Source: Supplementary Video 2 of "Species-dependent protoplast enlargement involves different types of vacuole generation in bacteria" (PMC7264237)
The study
The authues grow wall-less bacteria to giant size in salt media containing penicillin G, and compare vacuoles and membrane properties in Lelliottia amnigena (gram-negative) and Enterococcus faecalis (gram-positive), using microscopy and microinjection.

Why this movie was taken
It is a microinjection trial on L. amnigena spheroplasts incubated for 28 h in eMMB3CaKMg medium (calcium, potassium and magnesium salts) with penicillin G. Their outer membrane was removed, leaving only the plasma membrane (protoplasts). A needle (0.5 µm pore) on a micromanipulator delivers blue fluorescent protein (BFP) solution; no holding pipette is used. Enlarged cells of this species are known to contain many vacuoles. Single-panel differential interference contrast view, so BFP fluorescence is not visible here. Scale bar 50 µm; no clock is printed and the frame interval is not stated. The match to Video 2 rests on file order and cell appearance; Video 1 shows the same procedure in E. faecalis.

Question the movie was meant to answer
Can solution be injected into these enlarged cells, and how do the cells and their internal structures respond to the needle and injection?

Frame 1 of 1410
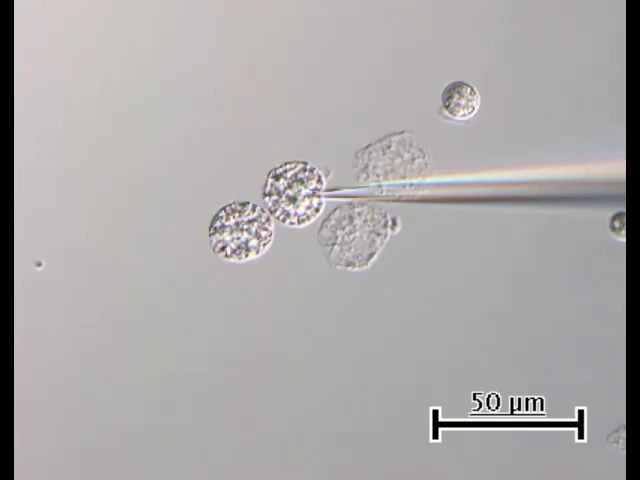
These are *Lelliottia amnigena* cells that have kept growing without a wall. Penicillin G blocks the enzymes that cross-link peptidoglycan, so a rod normally a few micrometres long cannot build its wall or divide, but goes on making membrane and cytoplasm and rounds into a sphere. With the outer membrane also removed, only the plasma membrane holds each cell together. Calcium and magnesium probably help stabilise its lipids, while the salts limit osmotic swelling. The experiment asks whether this bare membrane can be pierced, take in BFP solution and reseal, and whether the vacuoles survive.

Two cells about 20 µm across are still intact: they are round, sharply bounded and strongly refractile, and their interiors are crowded with granular compartments that are probably the vacuoles known in this species. A smaller cell, about 13 µm, keeps a smooth cap beside its granular region, so its contents are unevenly distributed. Two pale, ragged bodies next to the needle have probably lysed, losing dense cytoplasm but keeping a mesh of internal membranes; what broke them is not shown. The needle tip meets the edge of one intact cell, whose round outline gives no sign yet of entry or injection.

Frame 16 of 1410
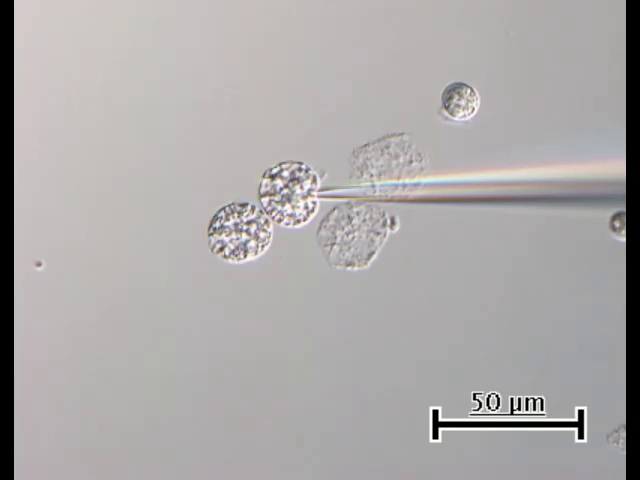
The target protoplast is pushed by the advancing needle and begins to dent, without visible piercing. It slides about 1.5 µm ahead of the tip, almost all within the first ten frames, and its margin folds inward by roughly 1 µm where the glass presses. The rest of the cell stays round, refractile and packed with compartments, so its plasma membrane is still holding in the cytoplasm. With no wall and no holding pipette, the only resistance comes from drag, weak adhesion to the dish and the neighbouring cell. A bilayer bends easily, so it can dimple while the whole sphere slides away before membrane tension reaches the breaking point. The neighbour shifts only about 0.4 µm, so it may act as a weak backstop.

The upper lysed body moves with the needle about half as far as the target, probably because its residual membranes stick to the glass, and it holds together as one sheet. Granule patterns change in the untouched neighbour too, so a slight focus shift probably contributes to the change in texture. Nothing yet indicates injection.

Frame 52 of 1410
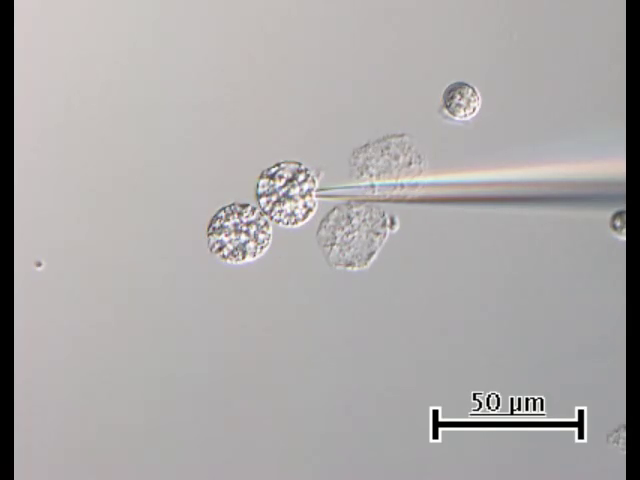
The target protoplast gives way to the needle partly by bending: it moves only about 0.5 µm further toward its neighbour, while the shallow dimple at the tip, roughly 1 µm deep, persists. A fluid bilayer resists stretching strongly but bends easily, so a sustained push should first indent the surface and only later raise the tension enough to open a pore. The first stage is visible here; the second is not. The rest of the outline is round and the compartments remain dense and refractile, so the membrane has not leaked noticeably. The vacuole pattern changes more than in the untouched neighbour, which fits contents being jostled or a slight roll.

The neighbour barely moves and does not flatten where the two cells meet, which fits the backstop idea but suggests little force is passing between them. The lysed bodies keep their mesh, and the upper one shifts only slightly alongside the needle. The target has not swollen measurably, so there is still no sign of injection, although a very small volume could go unnoticed without the BFP signal.

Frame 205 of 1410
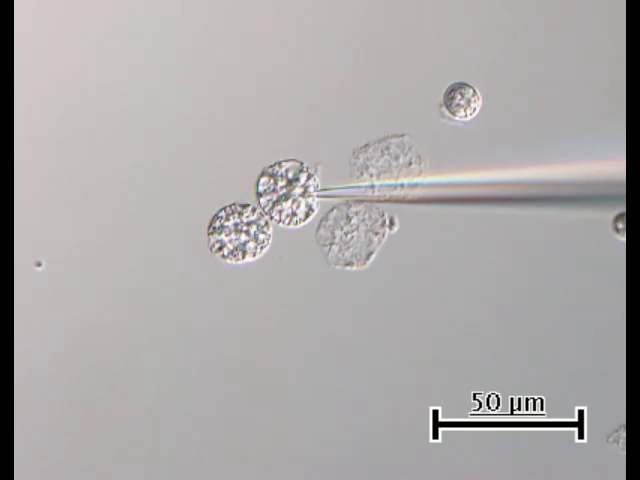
The target protoplast rearranges its contents beside the needle while its size barely changes, so this is a local response rather than clear inflation. Close to frame 135 the compartments next to the tip change pattern within about three frames, as the needle makes a tiny jolt, and the new pattern then persists. The untouched neighbour shows no matching change, so focus is an unlikely cause. A small vacuole may have been displaced, opened or merged there, or a pulse of fluid may have entered; none of these is resolved. Elsewhere the evenly packed compartments give way to larger clear patches and darker bands, and a rounded clear compartment becomes visible beneath the upper margin.

The mean diameter rises by only about 0.2 µm, within measurement error, although the upper margin moves outward by roughly 0.5 µm late in the interval. That could be the first hint of swelling or a change of shape. The dimple at the tip remains, and the refractile contents and closed outline argue against a large tear. Without the BFP signal, entry into cytoplasm or vacuole remains unproven.

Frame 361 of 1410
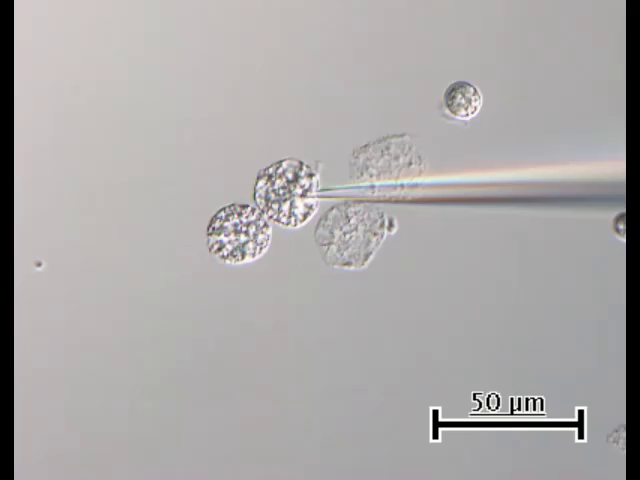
The target protoplast is now slowly enlarging while staying intact, the first measurable sign that it may be gaining fluid. Its mean diameter rises by about 0.7 µm, whereas the untouched neighbour stays the same size, so focus or a change of scale cannot explain it. Needle solution, water entering through a leaky membrane or a slight flattening of the cell against the dish could all enlarge its outline. A bilayer tolerates only a few percent stretch, so further growth would need spare membrane from folds or vacuoles unless the cell is merely flattening.

A rounded clear compartment a few micrometres wide becomes established beneath the upper margin, whose edge turns slightly angular above it. A broad clear patch also develops near the tip, while the centre becomes more finely and faintly patterned. The vacuoles are therefore probably being displaced or turned within fluid cytoplasm, and the neighbour's texture changes much less. The needle seems to overlap the cell margin, but it may only lie above or below an indented membrane. Dense, refractile contents still argue against lysis, and the neighbour remains round, so little force seems to reach it.

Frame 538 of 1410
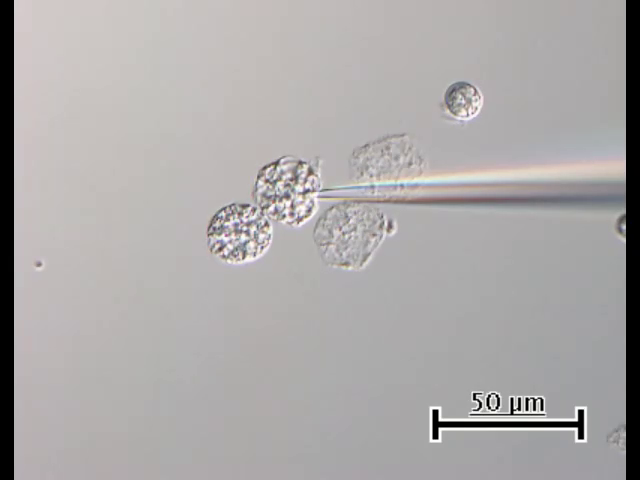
The target protoplast is probably gathering clear fluid at its upper margin, either beneath the plasma membrane or in a vacuole pressed against it. The rounded compartment already there becomes a smooth, pale dome, and the membrane over it moves outward by about 1 µm. Overall width and height increase by only about 0.5 µm, so slow enlargement and redistribution of contents are probably both at work. Fluid from the needle could collect this way, but so could water entering by osmosis or a peripheral vacuole turning into view.

A second rounded bump, 2-3 µm across, pushes out just above the tip. The outline becomes more lobed, as though vacuoles press against a thin membrane with no wall to smooth it. The neighbour stays round without a similar dome, favouring a local effect of the needle. The needle itself stays still and its apparent overlap with the cell does not deepen, so penetration remains unproven. Dense contents show that the cell has not lysed.

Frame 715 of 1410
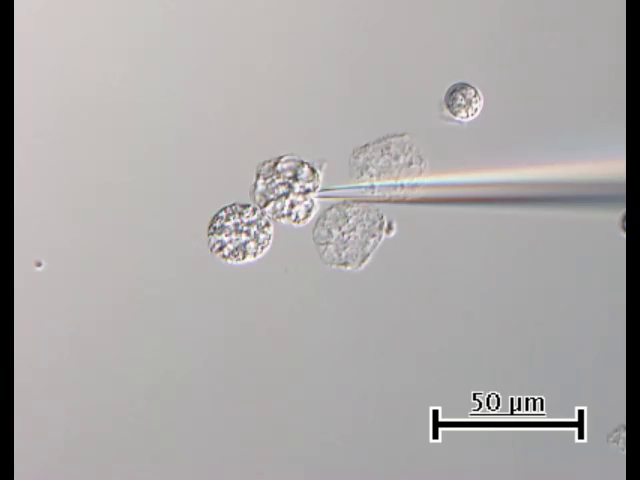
The target protoplast is changing from a nearly smooth sphere into a cluster of lobes, probably because its vacuoles are enlarging or merging and pressing against a plasma membrane with no wall to resist them. The bump beside the tip bulges outward, then abruptly collapses by about 1 µm around frame 615. A larger clear, rounded compartment then takes shape in the same upper, needle-side region. That sequence could be a vacuole merging with another or opening into the cytoplasm, but the step itself is not resolved. On the side away from the needle, part of the periphery fades into a paler, finely granular lobe.

The cell also becomes about 1 µm wider while its neighbour does not, so net enlargement or flattening continues alongside the internal rearrangement. The dimple at the tip persists, about 1.5 µm deep, and a lower lobe is partly set off below it, so the membrane is probably indented or held there while the contents bulge around it. The upper dome persists and broadens, making a brief rotation less likely. The neighbour stays round and finely granular, favouring a needle-related response, but BFP delivery remains unproven. The target keeps substantial refractile contents and has not collapsed into a pale ghost.

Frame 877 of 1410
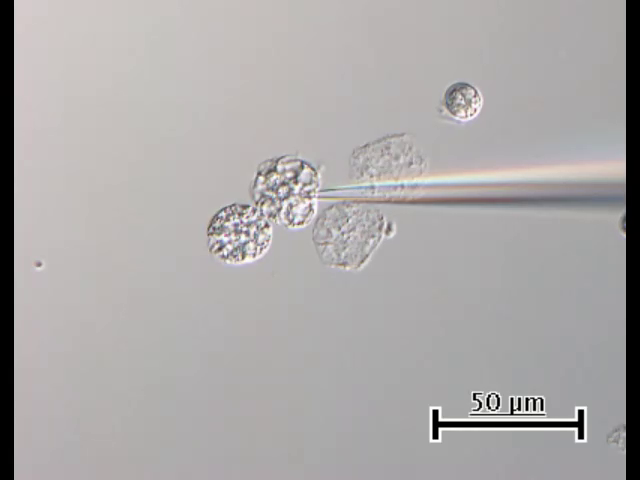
The target protoplast continues to enlarge and divide into rounded lobes, probably because a few large vacuoles now shape its soft surface. Its mean diameter reaches nearly 24 µm, about 1.8 µm more than at first contact, while the untouched neighbour has not grown. The lobe below the tip becomes the most distinct: it extends about 1.5 µm further outward and gains a nearly complete curved boundary, roughly 10 µm across, with a clearer centre. Just above the tip, a round clear vacuole about 4 µm across becomes sharply defined, and a smaller lobe stands out toward the neighbour. The upper dome persists, supporting vacuole enlargement or merging over rotation, although no single fusion is resolved.

If the cell has stayed roughly spherical, it has gained about a quarter in volume and some 17% in surface, far more than a bilayer can stretch. Membrane would have to come from folds or from vacuoles joining the plasma membrane, unless the cell has partly flattened. The position of the clear vacuole and lobe on either side of the tip makes local fluid delivery plausible, but does not prove it. The neighbour stays round, and the target has still not collapsed.

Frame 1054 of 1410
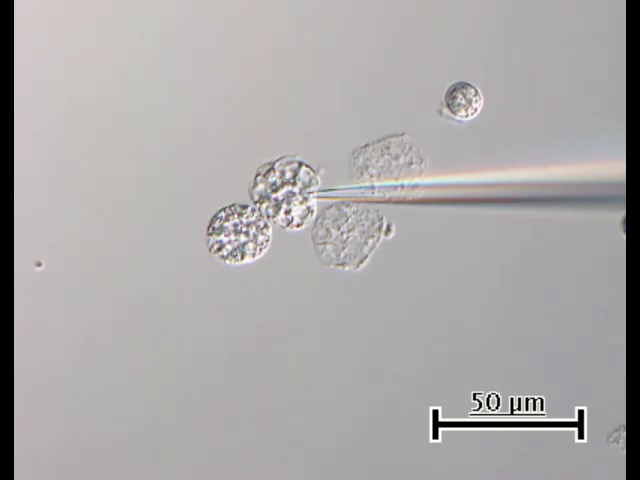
The target protoplast stops enlarging and loses its sharpest internal partition while staying intact, so the lobe below the needle was not a lasting, separate compartment. The lobe's curved boundary breaks up early in the interval, and clear areas separated by darker bands then run across that region. The vacuole there may have merged, broken open into the cytoplasm or shifted out of the plane; no membrane rupture or fusion is resolved. The clear vacuole just above the tip widens and becomes more faceted, so vacuoles are still being rearranged rather than simply lost.

The cell's mean diameter holds near 23.7 µm. The side away from the needle moves by only about 0.3 µm and the lower lobe by about 0.7 µm, so any fluid entry has become very slow. The line of the needle can be followed further across the cell margin, but the needle has not moved and the dimple is no deeper; the contents above it may simply have become clearer. The target keeps its refractile contents, so slow leakage, if any, has not led to lysis. The neighbour stays round and finely granular, again favouring a needle-related response.

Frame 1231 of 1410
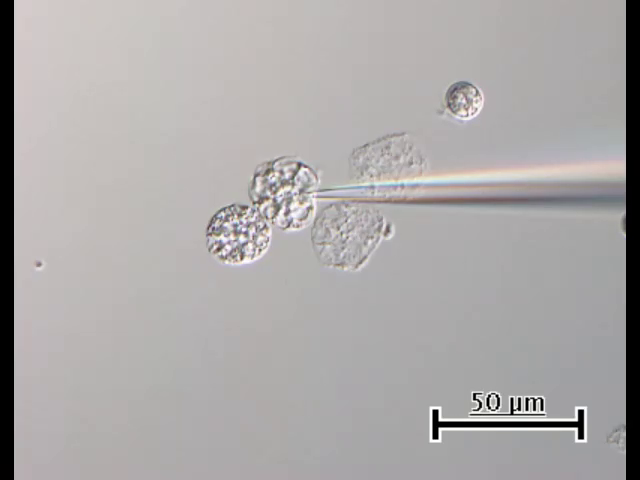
The target protoplast has nearly stopped reorganising and holds its enlarged, lobed shape, which suggests that whatever drove the swelling has run down or been balanced. Its size does not change measurably, and the pattern of large clear compartments persists much better than in any earlier interval. The lobe below the needle keeps its clear compartments, several micrometres across, and the faceted clear vacuole just above the tip becomes a little larger and smoother. It is probably a stable vacuole or a fluid pocket under the plasma membrane. No individual fusion is resolved.

The needle stays still and the dimple beneath it is no deeper, although the line of the glass can be traced further over the clearer contents. The soft membrane is therefore either folded around the tip or sealed around a tip that has entered; large fluid delivery looks unlikely over this interval. The fluid may have stopped flowing, or osmotic balance may have been reached across a closed membrane. Refractile contents and a closed outline still argue against lysis, while the neighbour remains round and finely granular.

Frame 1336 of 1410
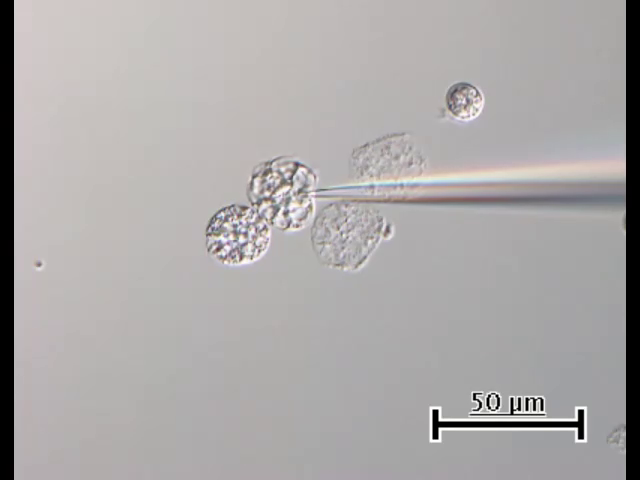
The target protoplast keeps its foam-like arrangement almost unchanged: large, clear vacuoles pack against one another, separated by thin bands of what is probably remaining cytoplasm. The angular compartments in its upper half and the elongated, faceted one just above the tip persist with only small changes. Soft vacuoles pressed together flatten at their contacts, so crowding can explain these shapes without new fusion, and none is resolved. The long stability also suggests that the vacuole membranes are not continuing to merge. A small focus change may sharpen some boundaries.

The cell's size stays the same and the tip stays in its dimple without going visibly deeper, arguing against large fluid delivery. In the last few frames the cell begins to shift, by about 0.4 µm, away from the needle, and its margin above the tip draws in slightly, so the needle has probably started to move again. The upper dome and lower lobe persist and the contents remain refractile, so the plasma membrane has sealed around the tip or was never pierced. Without the BFP signal, these cannot be told apart.

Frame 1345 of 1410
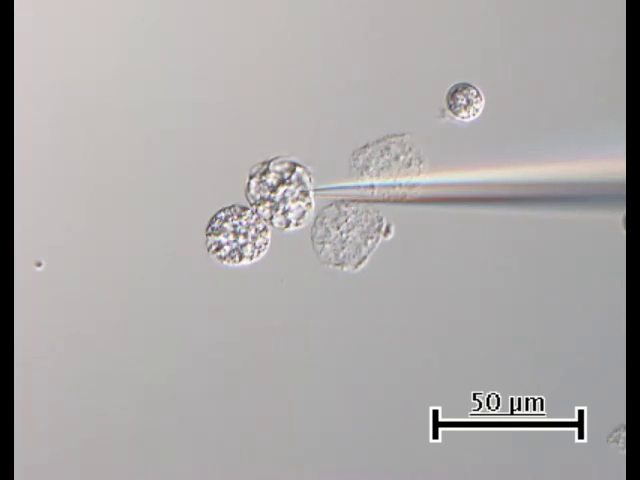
The target protoplast is deformed abruptly as the needle moves again, and the dimple that had lasted since first contact flattens out. Within nine frames the margin above the tip draws back by nearly 2 µm, while the cell slides about 0.5 µm toward its neighbour and the lower lobe stays in place. A smooth, slightly flattened membrane then spans the former dimple. The needle's outline changes at the same moment, so the glass is probably shifting and changing how it bears on the upper lobe; release of membrane that clung to the tip could contribute. A pulse of fluid is less likely, because the cell does not enlarge.

The pale, faceted compartment above the tip becomes narrower and less distinct, and a darker, more broken pattern replaces the broad clear areas beside it, so the contents probably shift as the cell turns or its upper lobe is compressed. The rapid change after long stability shows that the foam-like packing is soft and easily rearranged. The line of the tip still crosses the margin slightly. The upper dome persists and the contents stay refractile, so the disturbance has not caused lysis, but neither puncture with resealing nor BFP delivery is shown.

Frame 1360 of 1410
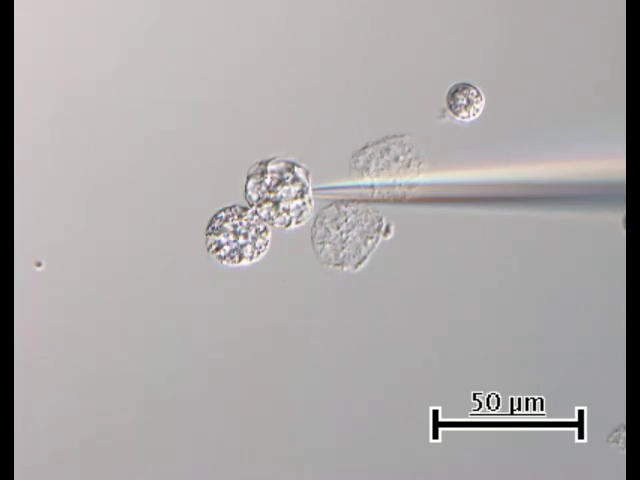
The target protoplast stays intact while its contents rearrange further, probably because the moving needle makes the soft cell roll or tilt. Its needle-side membrane remains smooth and slightly flattened, the margin above the tip draws back by another 0.5 µm or so, and the cell drifts about 0.4 µm away from the needle. Its size hardly changes, so a large fluid pulse is unlikely. The line of the needle now ends at the cell edge, so the tip may have slipped off or lie at a different height.

The upper dome becomes broader and smoother, extending toward the needle side, and the pale compartment above the tip narrows to a wedge. Clear fluid or a peripheral vacuole may be spreading beneath the membrane, although a small roll could also bring it into view. The compartments below change strongly, partly in one step near the end of the interval, whereas the neighbour's largely keep their pattern. No fusion is resolved. The contents stay refractile and the neighbour stays round. If the membrane was pierced, any hole has closed well enough to prevent visible collapse, but puncture itself is still unproven.

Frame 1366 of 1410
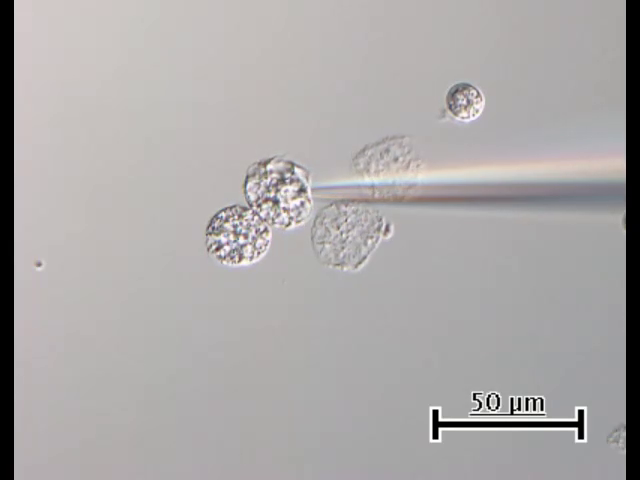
The target protoplast is pushed and tilted a little further as the needle moves vertically, changing how it bears on the soft membrane. The needle blurs over these few frames while the untouched cells stay about as sharp, so the glass is leaving the focal plane. The upper lysed body shifts slightly toward the needle axis with it, which fits residual membranes sticking to the glass.

The target's margin away from the needle moves outward by about 0.5 µm, while the needle-side margin moves by no more than about 0.3 µm and stays smooth and nearly straight. The pale wedge beneath the upper needle-side membrane persists, with a slightly sharper corner. The upper dome remains broad and clear. Near the tip, the compartments rearrange into a broader clear area beside darker patches, within a few frames; a slight roll or tilt is likelier than sudden fusion, because the outline hardly changes. The cell does not clearly enlarge or turn pale, arguing against both a large injection and lysis.

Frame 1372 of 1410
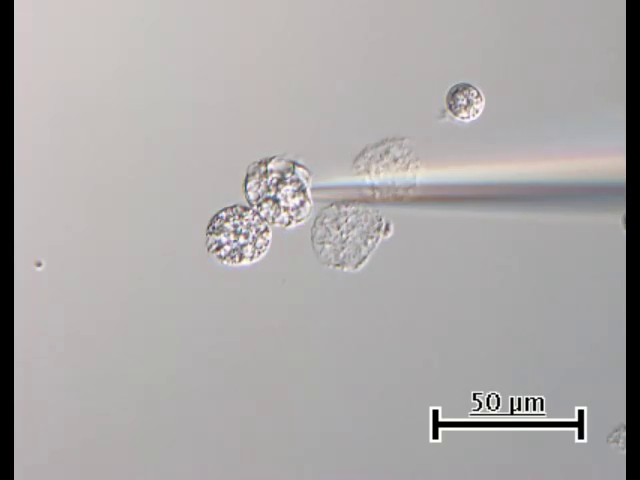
The target protoplast changes little while the needle moves further out of focus, so its plasma membrane is tolerating the moving glass. Its needle-side margin stays nearly straight, with a dent of at most 0.3 µm, and only the corner above the tip becomes more angular. The pale pocket beneath that corner is more sharply outlined as a long, narrow compartment, and the upper dome and the large clear vacuoles in the lower half persist. The tip, or membrane stuck to it, may still be tugging on the corner, but a slight tilt could sharpen it too. The same compartments remain recognisable, so these vacuoles are not fusing or splitting visibly.

The upper lysed body shifts by less than 1 µm toward the needle axis, and its target-side edge draws in slightly, consistent with its residual membranes sticking to the moving glass. The target keeps its width and refractile contents, so needle movement has not caused a large leak. It also does not swell, leaving BFP delivery unproven.

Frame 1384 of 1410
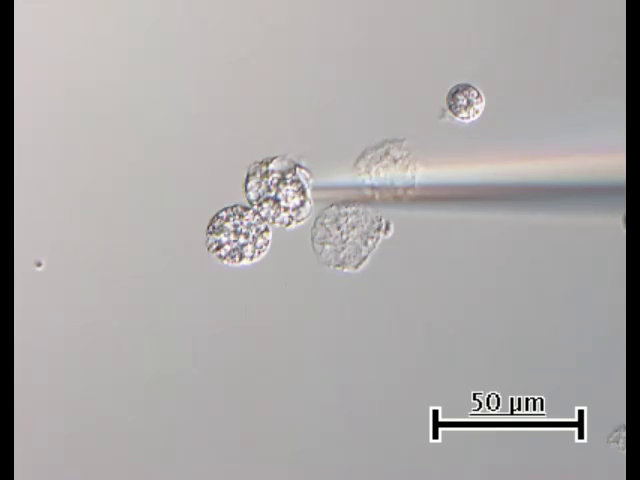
The target protoplast changes little while the needle keeps blurring out of focus, so its plasma membrane is tolerating the moving glass without visible rupture. The angular corner above the tip, the nearly straight needle-side margin and the large clear vacuoles all persist, with only small shifts in the pale pockets near the upper edge. The cell moves by no more than about 0.2 µm and does not snap back, so there is little sign of a strong pull. The tip is now too blurred to show whether membrane still adheres to it.

The upper lysed body responds more clearly: its upper edge creeps a further 0.2-0.5 µm toward the needle axis, and its target-side edge draws in. Its residual membrane sheet is probably being tilted or gathered by glass it sticks to. Late in the interval its shoulder away from the target fades, but this may only be the blurring needle overlying it or the sheet leaving the focal plane. The lower lysed body hardly changes, favouring a local pull. The target's unchanged width and refractile contents again show neither lysis nor large fluid uptake.

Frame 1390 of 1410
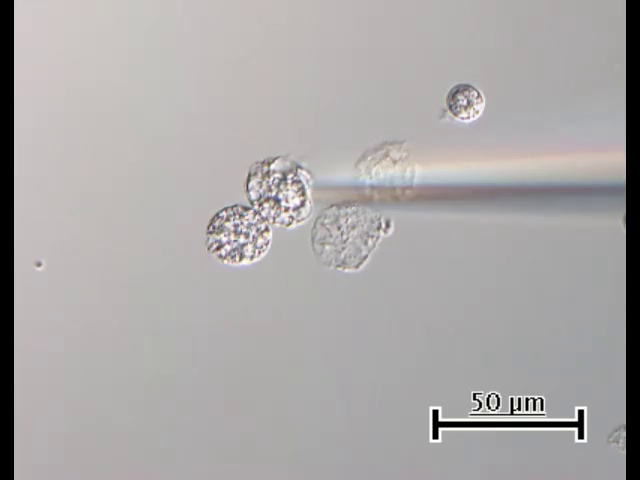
The target protoplast now seems to be pulled slightly toward the needle, which suggests that some of its membrane still clings to the glass. Late in the interval the cell shifts about 0.5 µm toward the tip as the needle blurs further, while the neighbour stays in place, so drift of the whole field is unlikely. The shift is near the measurement limit and could also be a small roll, but it weakens my last reading that the cell was not following the needle. A patch of bilayer stuck to glass could tow a wall-less cell that is only weakly attached to the dish.

The pale vacuoles under the upper margin and the large clear ones below persist with only modest shifts. The upper lysed body also moves by less than 1 µm, toward the needle axis, fitting continued adhesion of its residual membranes. The target neither pales nor swells, so the pull has not visibly torn it; BFP delivery remains unproven.

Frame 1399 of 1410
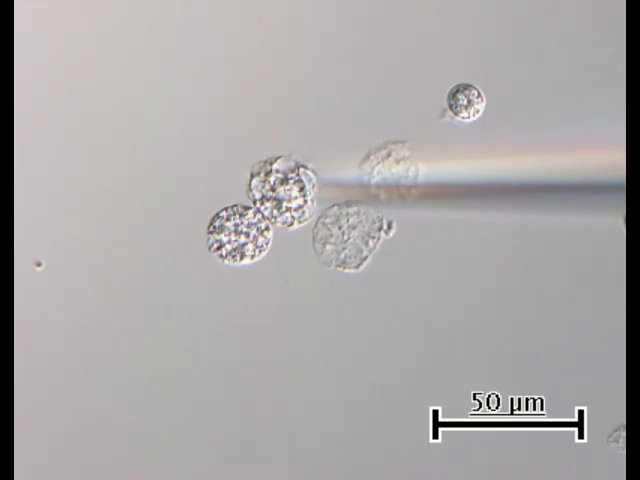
The target protoplast is drawn toward the retreating needle, as though its membrane or the fluid around it were being pulled along. Its needle-side margin above the tip advances about 1.5 µm, mostly in the second half of the interval, while its far margin moves about 0.5 µm, so the upper lobe is bulging as well as the cell sliding. Close to the tip the margin moves less, leaving a notch about 1 µm deep between the lobes. The upper lysed body moves about 0.8 µm the same way, fitting adhesion to glass that is withdrawing along its axis. However, the lower lysed body also follows by about 0.3 µm and the neighbour by about 0.2 µm, so flow drawn in behind the needle probably contributes.

The narrow clear pocket beneath the upper needle-side margin widens, and other vacuoles become more sharply outlined. Pulling or a small roll probably opens or exposes existing vacuoles, since no fusion is resolved. The overall size does not increase, so there is no sign of fluid uptake. The target stays refractile without a visible tear, so its soft envelope is tolerating the pull; BFP delivery remains unproven.

